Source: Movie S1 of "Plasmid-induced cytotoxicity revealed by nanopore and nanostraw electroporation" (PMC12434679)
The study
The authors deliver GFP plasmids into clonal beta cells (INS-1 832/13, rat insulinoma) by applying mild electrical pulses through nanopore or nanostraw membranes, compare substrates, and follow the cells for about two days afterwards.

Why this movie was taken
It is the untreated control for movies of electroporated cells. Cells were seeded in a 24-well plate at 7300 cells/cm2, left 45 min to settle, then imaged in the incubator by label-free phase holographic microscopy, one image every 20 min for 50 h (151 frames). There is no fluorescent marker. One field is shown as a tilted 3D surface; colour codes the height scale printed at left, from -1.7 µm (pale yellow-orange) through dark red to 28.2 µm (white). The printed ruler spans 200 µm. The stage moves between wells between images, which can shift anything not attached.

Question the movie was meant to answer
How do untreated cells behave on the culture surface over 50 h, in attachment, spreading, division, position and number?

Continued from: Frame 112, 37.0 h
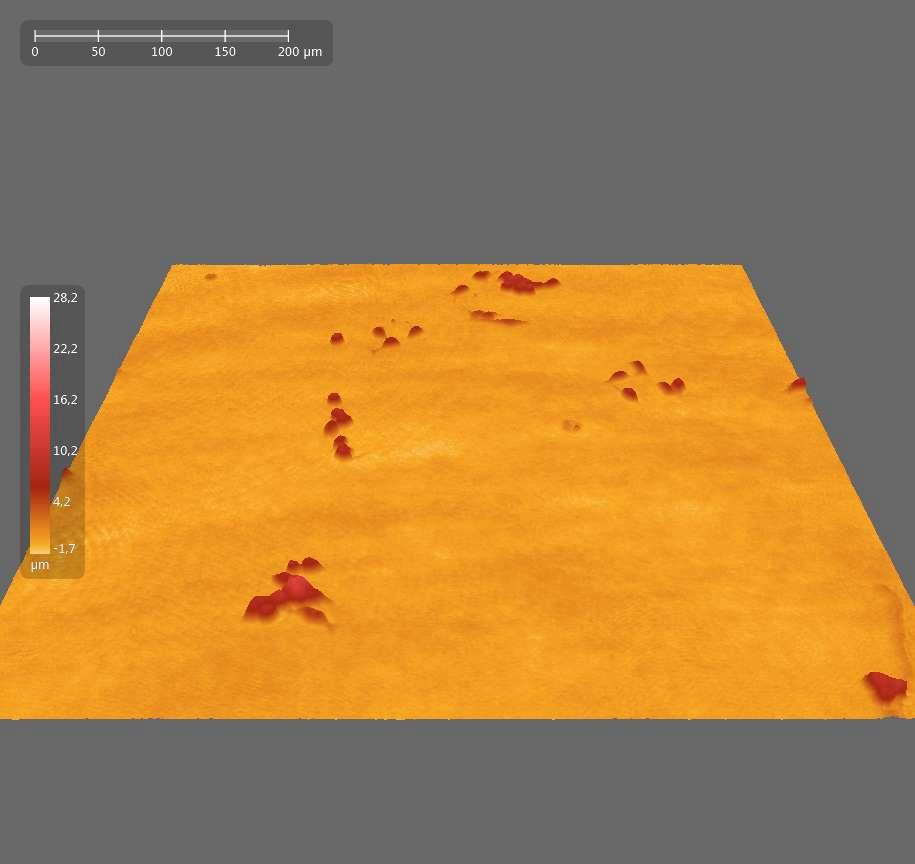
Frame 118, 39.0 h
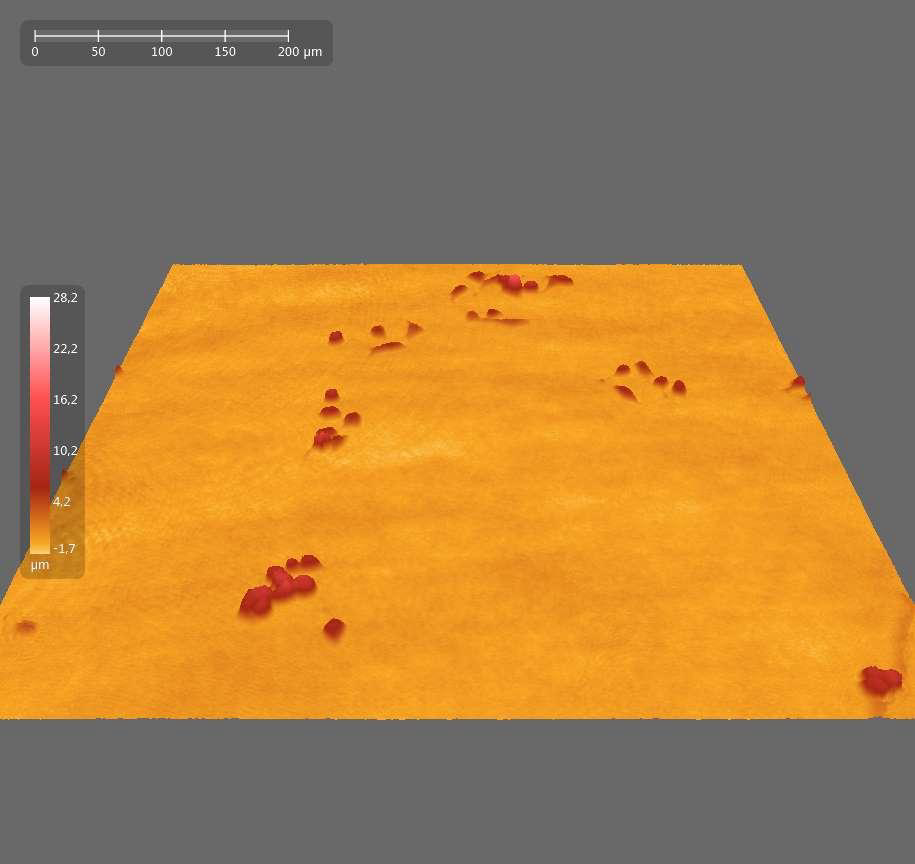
The anchored cells are crawling out of their clusters and changing shape on the plastic, while the cores of two clusters gain or lose height. The tapered cell at the front clump's edge pulls away by 37.7 h and rounds into a separate dome by 38.3 h, as expected if adhesion at the front holds while actomyosin retracts the rear. The clump's tall dome persists to 38.7 h, then gives way to lower, side-by-side lobes at 39.0 h; division or unstacking fits equally well. A new peak rises in the rear mound from 38.7 h, possibly mitotic rounding or one cell climbing on another.

In the middle, one cell stretches between the two groups at 38.0 to 38.3 h and then joins the front one, reopening the row. The two domes that appeared at 36.7 h stay as separate cells behind it, so that doubling lasted. The rear-left migrant flattens into a spindle, and the touching pair on the right parts. Ahead of the rear mound, two small domes draw apart beside the thin extension from 37.7 h; they are probably the daughters of the cell that rounded and split at 34.0 h.

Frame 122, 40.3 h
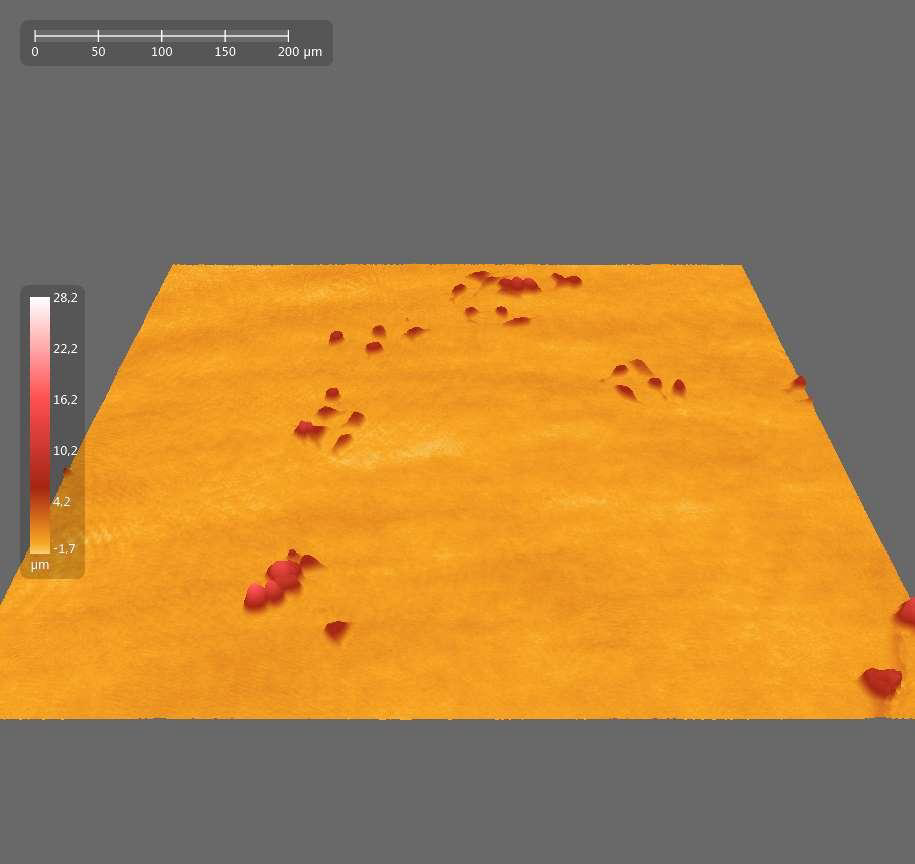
Two clusters pile up and then open again, but neither case shows that cells were added. The new peak in the rear mound stays tall through 39.7 h, then gives way to lower lobes side by side at 40.0 h. Mitotic rounding and cytokinesis could do this, yet with so many cells in the mound the lobes cannot be counted before and after, so unstacking is as likely. The middle row's front group rises at 39.3 h and opens into low lobes by 40.0 h while a neighbour pulls clear of it at 39.7 h; about three bodies stand there before and after and their optical volume hardly changes, which argues for climbing rather than division.

The front clump recompacts as its side lobe merges into a large dome by 39.7 h, so its opening at 39.0 h was reversible and is poor evidence for division.

The rear-left spindle retracts into a dome at its trailing end between 40.0 and 40.3 h, probably by releasing its front adhesions. Ahead of the rear mound, the thin extension shortens into a separate low body beside both domes, so it was probably a third, flattened cell.

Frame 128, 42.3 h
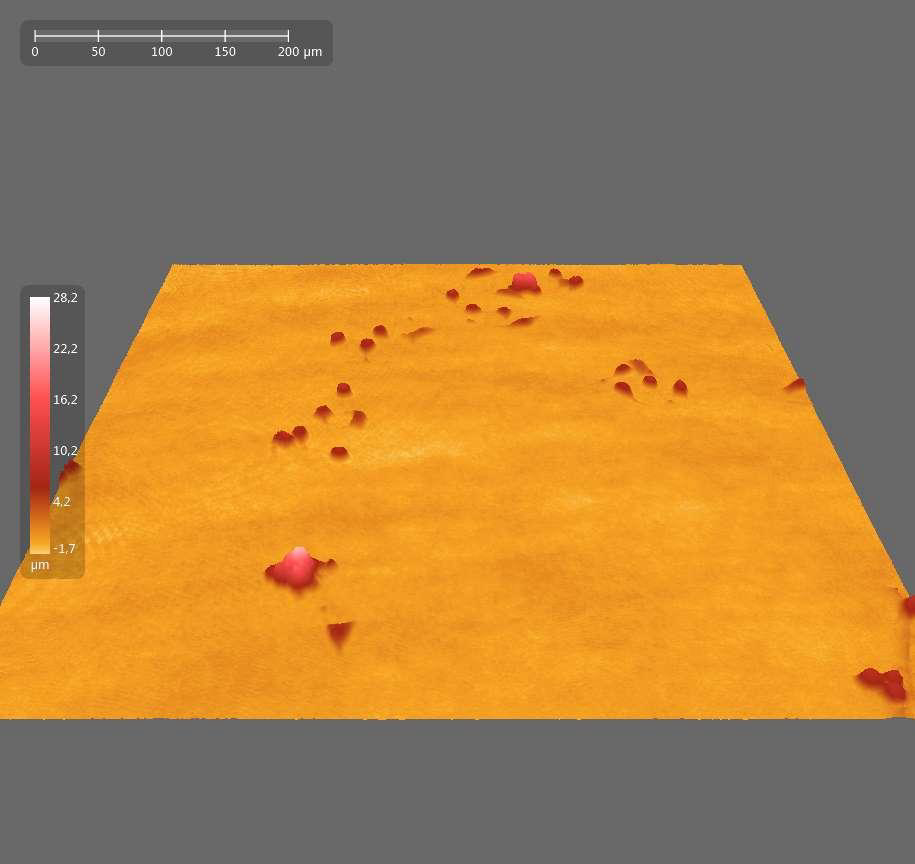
Cohesion and contraction are winning inside the two largest clusters, while cells around them stay separate. The front clump folds from a lobed chain at 40.3 h into one mound by 41.0 h, then rises to a peak above 20 µm on a low skirt. That height and slow build-up suggest cells piling up under cadherin adhesion and cortical tension; one mitotic cell on top remains possible.

The rear mound also re-forms a tall dome from 41.0 h, so its side-by-side lobes at 40.0 h were probably cells unstacking. The middle row's two front bodies merge into one peak at 41.7 h and reopen by 42.0 h. Being two beforehand, they probably climbed over one another rather than divided.

Elsewhere, the tapered cell beside that pair rounds up by 41.7 h, presumably releasing adhesions, while one rear-left cell and the cell ahead of the front clump flatten. Spreading therefore remains individual and reversible.

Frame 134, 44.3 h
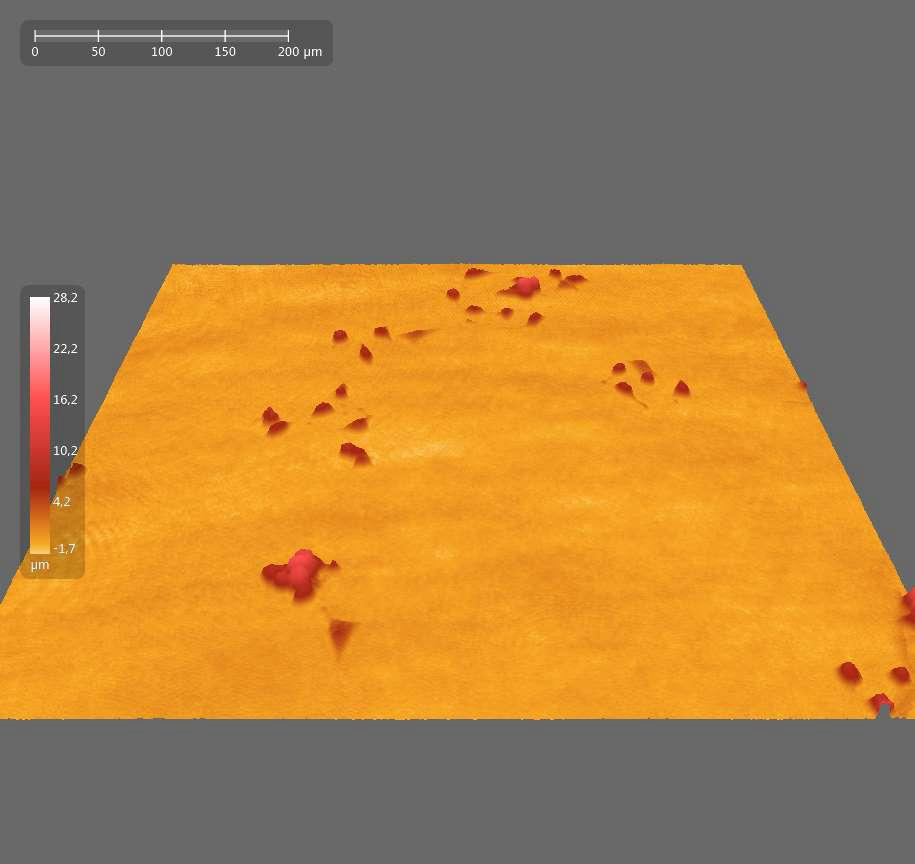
Tall piles are relaxing, and the surface still gains cells by capture. The front clump sinks from its peak above 20 µm, mostly by 43.3 h, and opens into broad lobes by 44.3 h. This gradual lowering suggests stacked cells slipping back onto the substrate as contraction yields to adhesion, and gives no sign of one mitotic cell splitting.

In the middle row, the two front bodies fuse into one tall dome by 43.3 h and reopen by 44.0 h along a new axis. Two cells before and after again argue for climbing or rotating around each other rather than division.

A rounded body appears at 43.0 h, jumps mid-field at 43.3 h, then vanishes as the nearby single becomes two-lobed at 43.7 h and stays so; cell-cell adhesion probably caught it.

The front-right trio pulls apart by 43.3 h, and the cell ahead of the front clump flattens further. A tapered rear cell rounds up instead, so spreading remains individual.

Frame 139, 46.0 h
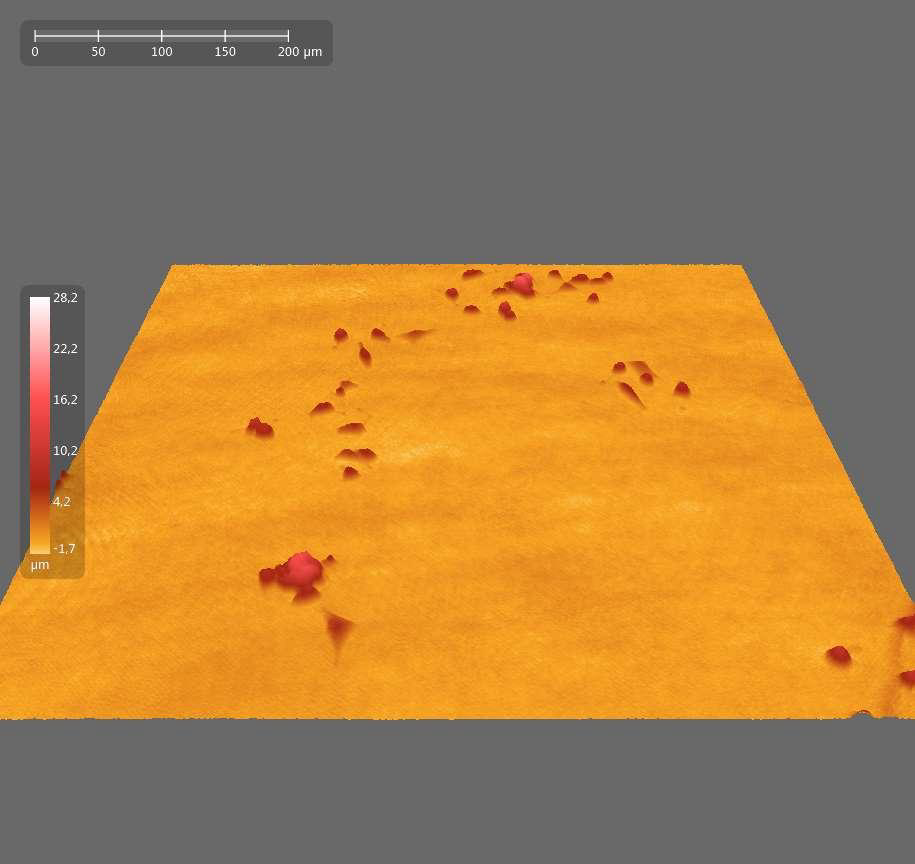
The middle row's front group, a single cell that has just captured one body, now holds three. They draw into a compact dome at 45.0 h, open as a touching trio by 45.3 h, and one stands clear in front by 46.0 h. Nothing is seen to join and the group's optical volume stays flat, so one of the two has probably divided; the captured body was about half as large again as its host, as expected of a cell late in its cycle, though a captured doublet would look the same. Behind it, the rearmost dome of the row resolves from 45.3 h into two small, low parts at unchanged volume, either uneven spreading or another division.

In the right-hand group, a tapered cell moves its body along its thin process to become a spindle by 45.3 h and stays that way, suggesting that adhesions at the process hold while actomyosin draws the body forward. The left pair repeats its stacking and shifts outward together, so its cell-cell bond outlasts its grip on the plastic.

The front clump tightens again into a smooth dome, probably by renewed cortical tension. Two rear domes close up by 45.7 h. A body at the rear corner vanishes as the neighbouring row lengthens at 45.0 h, probably another capture.

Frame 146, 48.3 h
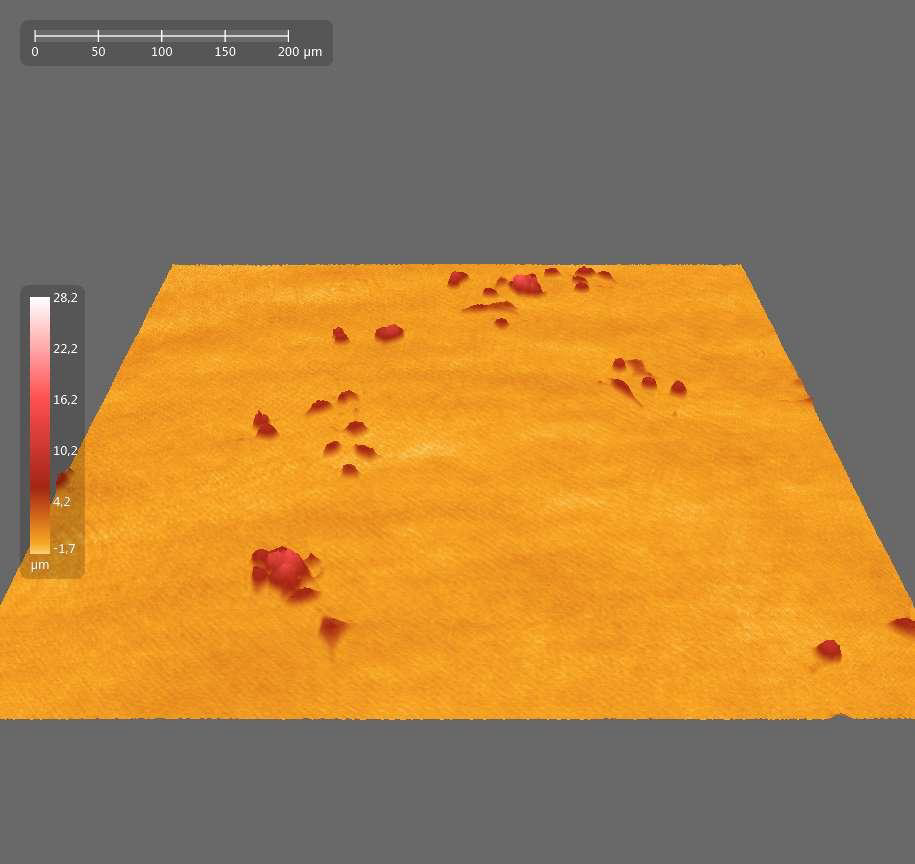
A spread cell rounds up and becomes two, probably the clearest division of this stretch, while cell-cell adhesion draws its neighbours together. Between the rear mound and the middle row, a flat, long-extended spindle is one smooth dome at 46.7 h, and at 47.0 h two small, equal, touching domes stand in its place. Losing adhesions to round up and then splitting within 20 to 40 min fits mitosis; a small cell landing beside it is the weaker alternative. The two join a nearby dome and a tapered cell by 47.3 h, and all four pack into one compact mound by 48.0 h, leaving the outer dome apart, probably through crawling and cadherin contacts.

The isolated left pair contracts into one tall dome at 46.7 h and reopens by 47.3 h, later lying along a new axis, which fits climbing or rotation better than division. In the middle row, the touching pair separates gradually into distinct domes. In front of the rear mound, a long, low bridge of cells forms by 47.3 h as one rounded cell pulls clear.

The front clump broadens into lobes, its peak persisting; the triangular cell ahead and the right-hand spindle stay spread, so a few cells keep their anchorage through this interval.

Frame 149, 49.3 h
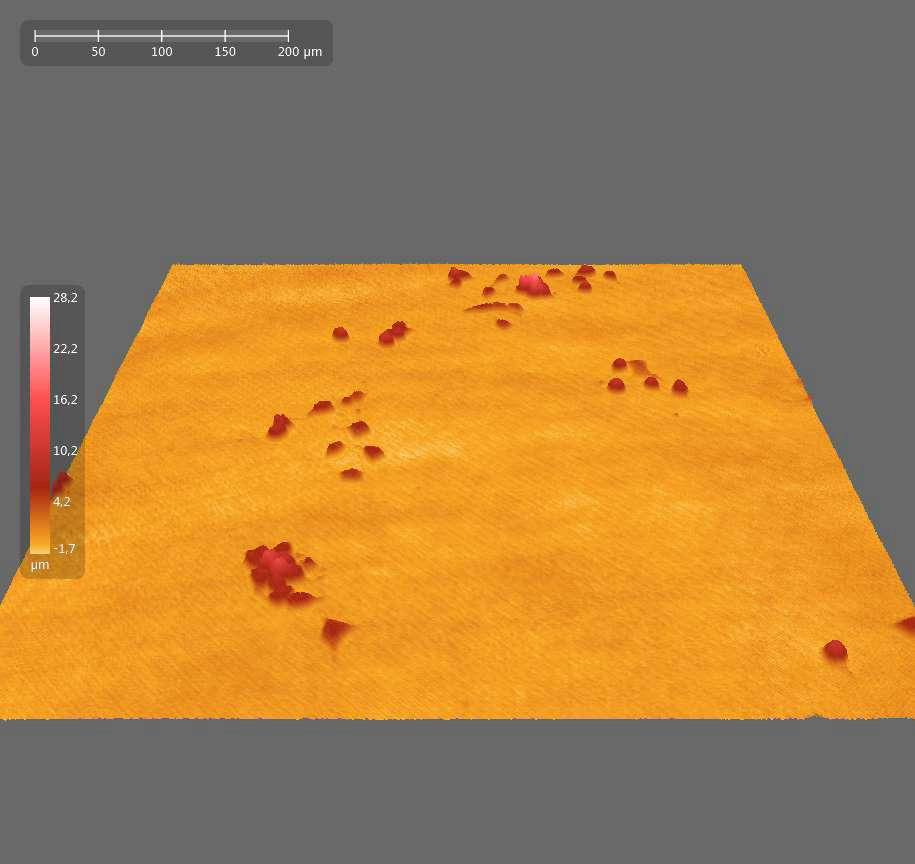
A large spread cell lets go of the plastic and rounds up. The right-hand spindle, drawn out since about 45 h, is still long at 48.7 h, shortens at 49.0 h and is a round dome by 49.3 h. Release of its far adhesions with actomyosin retraction could do this, but entry into mitosis is at least as likely: its optical volume has grown by about a third since 38 h and is now the largest in its group.

The left pair repeats its cycle: it draws into one tall dome at 48.7 h, then lengthens along a new axis, again favouring rotation or climbing. The compact mound behind it stretches from 48.7 h and opens into two lobes by 49.3 h, so its packing lasted about an hour.

In the middle row, the rearmost body again draws out into the two small, low parts it has shown on and off since about 45 h. Without a tall, rounded stage, uneven spreading explains this as well as division. The front clump extends lobes around its edge, while the triangular cell stays spread.

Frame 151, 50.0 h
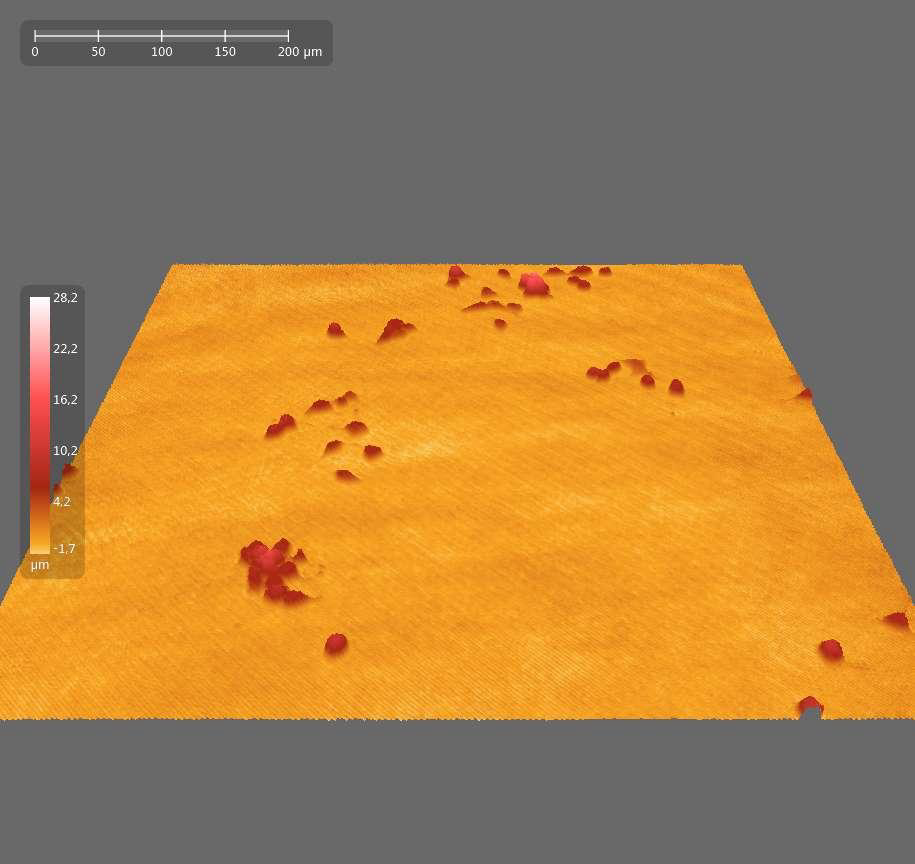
The well ends with a well-resolved division. The right-hand spindle that became a round dome at 49.3 h shifts and broadens by 49.7 h, then stands as two similar, touching lobes at 50.0 h, with its neighbours still in place and no newcomer seen. Long spreading, growth, rounding and then two halves within about an hour is the order expected of mitosis and cytokinesis; the movie stops before the halves separate.

The triangular cell ahead of the front clump, spread for hours, becomes a round dome between 49.7 and 50.0 h. It has released most of its adhesions, either by actomyosin retraction or on entering mitosis, and no later frame can tell which.

The front clump's peak lowers slightly as its cells fan out in distinct lobes, the left pair stretches along its axis, and the mound behind it spreads into a low, tapered mass.

At least forty bodies now stand where about ten began, and total optical volume is about four times that at 3.3 h, after the first arrivals. That gradual rise points to growth and division as the main source, with capture and entry at the margins adding an unknown share.

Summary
INS-1 832/13 beta cells balance integrin adhesion to plastic, cell-cell adhesion (probably cadherin) and the actomyosin tension that rounds them. None is labelled, so these roles come from other work. At 0 h about ten rounded bodies stood on bare plastic. Some were loose: the central pair left within 20 min, a clump resettled beside the front pair by 6.7 h, and captures enlarged the rear-left (2.0 h), middle (2.3 and 8.0 h) and rear (20.0 h) groups. Through 24.7 h cells stayed few, compact and mostly domed, yet grew. From about 28 h groups opened, bodies doubled, and cells crawled, flattened or trailed processes. Clusters repeatedly piled up and relaxed; the front clump exceeded 20 µm around 42.3 h and had broadened by 44.3 h. Spread cells rounded up again, and several then became two. At least forty bodies stood at the end, still clustered with bare plastic between.

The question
Largely answered for this well, but whether it is the untreated one is uncertain: no frame names the condition, and its place and format in the series suit the nanopore-treated movie better. In earlier work from this system, untreated controls had more cells at 48 h than any electroporated condition (PMC11247384), so the distinction matters. Cells attach unevenly: groups keep their territory while loose cells jump as late as 43 h. Most stay domed, and spreading is individual and reversible. Division does occur: the isolated right-hand cell doubles at 28.7 h, and rounding followed by two equal bodies is seen at 34.0, 36.7, 47.0 and 50.0 h; the rear-left two become four by 28.7 h. Total optical volume rises about fourfold from 3.3 to 50 h, doubling in roughly 24 h from 10 h onward, arrivals included. One field with arrivals and stacking cannot give a true division rate.

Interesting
1. Small groups pile up and reopen along new axes within about an hour without gaining volume (left pair, 43.3, 46.7 and 48.7 h). This could be contraction-driven rotation or climbing. Sure of the cycle and of no division there, unsure of the cause. Test with membrane and nuclear labels in confocal 3D, with and without a myosin inhibitor.

2. Groups loosen at about 28 h, as the first clear doublings appear. Crowding by daughters, or time needed to deposit matrix or restore integrins, could drive this. Fairly sure of the timing, while the cause is a guess. Test by blocking the cell cycle, seeding on laminin-rich matrix or blocking integrin β1, tracking replicate fields.

3. Spread cells round up shortly before becoming two (rear-left spindle, 46.7 to 47.0 h; right-hand spindle, 49.3 to 50.0 h). So late rounding need not mean poor attachment. Fairly sure for these two; the triangular cell, round only at 50.0 h, stays open, and an earlier spindle rounded at 40.3 h without dividing then. Test with a histone reporter, a paxillin reporter and longer imaging.

